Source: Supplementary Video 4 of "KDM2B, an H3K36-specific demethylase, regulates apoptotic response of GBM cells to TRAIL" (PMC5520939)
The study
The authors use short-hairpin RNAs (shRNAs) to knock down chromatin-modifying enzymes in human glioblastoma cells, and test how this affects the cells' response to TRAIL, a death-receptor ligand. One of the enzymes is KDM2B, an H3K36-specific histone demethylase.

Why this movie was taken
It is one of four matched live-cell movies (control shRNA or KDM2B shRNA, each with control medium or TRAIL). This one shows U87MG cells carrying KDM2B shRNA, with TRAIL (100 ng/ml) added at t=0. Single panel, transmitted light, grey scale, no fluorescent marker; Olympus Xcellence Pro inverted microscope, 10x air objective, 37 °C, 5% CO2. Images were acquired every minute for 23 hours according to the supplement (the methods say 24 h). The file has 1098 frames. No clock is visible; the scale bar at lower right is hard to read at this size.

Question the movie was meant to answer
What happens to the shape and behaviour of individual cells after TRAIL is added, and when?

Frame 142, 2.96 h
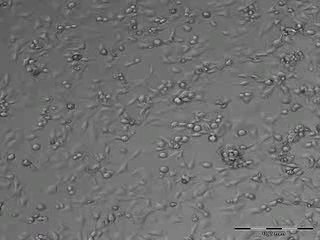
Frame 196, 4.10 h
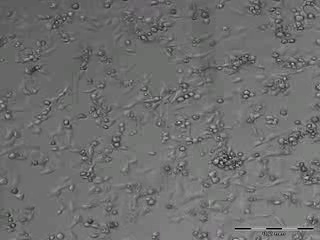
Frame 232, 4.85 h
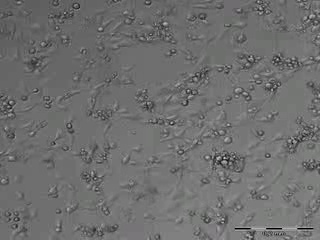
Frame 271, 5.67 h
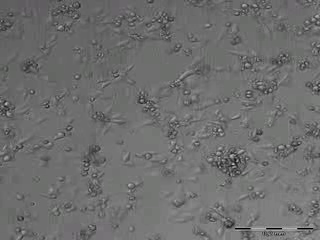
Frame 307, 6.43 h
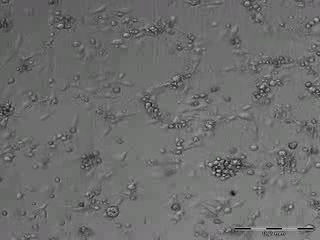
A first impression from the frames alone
Spread cells are lost in a rapid but asynchronous phase, then the loss nearly stops and leaves a slow tail. Seen: most cells are spread for about the first hour. More are round by 1.5-2 h and knobbly groups appear from about 2.6 h. Bare dish grows from about an eighth of the field at 2 h to about a third by 8 h (earlier notes), then hardly changes from 8 to 9 h, although some spindle cells remain and round later (for example about 12.6 h). Per the notes, control-shRNA cells with TRAIL respond later and keep their covered area, and knockdown without TRAIL stays spread. Known: cell-to-cell differences in caspase-8 activation and inhibitor levels spread out TRAIL death times. Inference: KDM2B loss may lower the death threshold in most cells, leaving a minority that is resistant or only slowly committed. The plateau hints at two subpopulations rather than one broad distribution.

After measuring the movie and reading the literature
TRAIL clears most spread cells fast, then slowly
After TRAIL, one filmed field of KDM2B-depleted glioblastoma cells loses most of its spread-cell area between 2 and 6 hours and then ever more slowly, but the movie cannot tell whether the few stragglers die late or survive.

What is missing comes first. The movie has no death marker, this condition has one field, and single-cell death times could not be measured. Of ten places with stragglers at about 10 h, two cells could be followed for hours, and neither clearly died. One became knobbly at about 15 h, nearly rounded at 17.8 h, then stretched and moved again to about 22 h. The other rounded at 12.6 h and became two or more bright bodies at 14.1 h, which could be division or fragmentation. My earlier reading, that stragglers die late, is withdrawn.

What is seen is a fast loss that slows. A texture classifier tested on the half of the field it had not seen (AUC about 0.9) puts spread-like area at 0.71 of the field at 2 h, 0.44 at 4 h, 0.33 at 6 h, 0.26 at 8 h and 0.13 after 20 h. Loss runs at 0.14 per hour at 2-4 h and 0.05 at 4-6 h. It is flat at 8-10 h, as the first reader said, then falls slowly again in one classifier; in a second, amplitude-free one, no later slope differs from zero. Debris settling on living cells could produce some of that late fall.

Bare dish, the first reader's measure, levels from 8 to 13 h, but it starts to grow only after 3 h and shrinks again as bodies scatter. It reports clumping as well as cell loss.

Controls differ as expected, in one movie each. Control shRNA with TRAIL responds after about 3.5 h, keeps about three quarters of its spread area and partly recovers; the no-TRAIL movies show no early drop. At the end the control field still holds many spindle cells and the knockdown field mostly round bodies, with a few elongated knobbly objects.

Two subpopulations are neither shown nor excluded. Two log-normals beat one over the whole movie, even with a reduced effective sample, but tie on 1.2-12 h and become degenerate on 1.2-20 h. Area is not cell number, and continuous variability with a fate threshold would give the same shape. Cause and mechanism are untested here.

The paper already plots the population result: impedance near zero by about 3 h, apoptotic bodies highest at 6 h, 24 h viability 11-30% (Fig 2) and caspase-inhibitor rescue (Fig 3). Asynchronous TRAIL death with a plateau of fractional killing is known in other lines (PMC6848270; PMC4461398). What remains is a sound but ordinary description of one field.

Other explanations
1. Two discrete subpopulations, sensitive and resistant. For: two log-normals fit better over the full time; flat 8-10 h; cell A re-elongates after 18 h. Against or neutral: tie on 1.2-12 h, degenerate parameters to 20 h; area is not cell number; continuous variability with a fate threshold gives the same curve. About 0.2.
2. Stragglers have weak knockdown. For: about half of KDM2B mRNA remains in bulk (Fig 2a) and control cells partly survive. No per-cell knockdown reading, so untested. About 0.25; overlaps rival 1 and the main view.
3. Stragglers all die, only later. For: texture area still falls between 14 and 18 h in one classifier. Against: 0 of 2 followed cells clearly died and one re-extended. About 0.25.
4. Artefact of focus, compression or clumping. As the cause of the fast loss under 0.05 (direct views and cross-tested classifier agree, no-TRAIL movies lack it). As a contributor to the bare-dish plateau and late texture loss about 0.5.
5. TRAIL is used up or decays. Not testable; control recovery after 16 h would fit. About 0.15 as a contributor.

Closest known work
Nearest: PMC6848270 (opened, passages): ten cancer lines + TRAIL by mass cytometry; says TRAIL apoptosis progresses asynchronously over hours and marks a plateau in fractional killing in HeLa over 0-24 h, with nonheritable resistance. Same: fast loss then plateau. Differs: fixed cells, no KDM2B, no shape.
PMC4461398 (opened, passages): HeLa caspase-8 reporter; variable death times, including earlier work with cycloheximide (40 min to 8-12 h), and a threshold separating survivors within continuous variability. Differs: line, reporter, no KDM2B.
PMC5520939 (source, opened): same experiment; kinetics of the population plotted, stragglers not analysed.
PMC8225658 (opened, passages): live kinetics of death in GBM lines with a TRAIL-receptor agonist; different drug and lines.
PMC4207462 (abstract only): variability model of fractional killing.
Left as new: only a description of the slowing tail in this cell line and knockdown, in one field. One KDM2B + TRAIL search found no other study.

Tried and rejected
Claim that stragglers die late (my first version): withdrawn after denser following. Bare area as a proxy for cell loss: lags, saturates, reverses. First classifier run returned nothing; simplified and rerun. Amplitude-free version: noisier, periodic compression ripple, late slopes not different from zero. Two-population fit: preferred over the full time but not on 1.2-12 h, so not accepted either way. Following individual stragglers: 2 of 10 places followable. No formal whole-field cell count; cells are a few pixels wide.

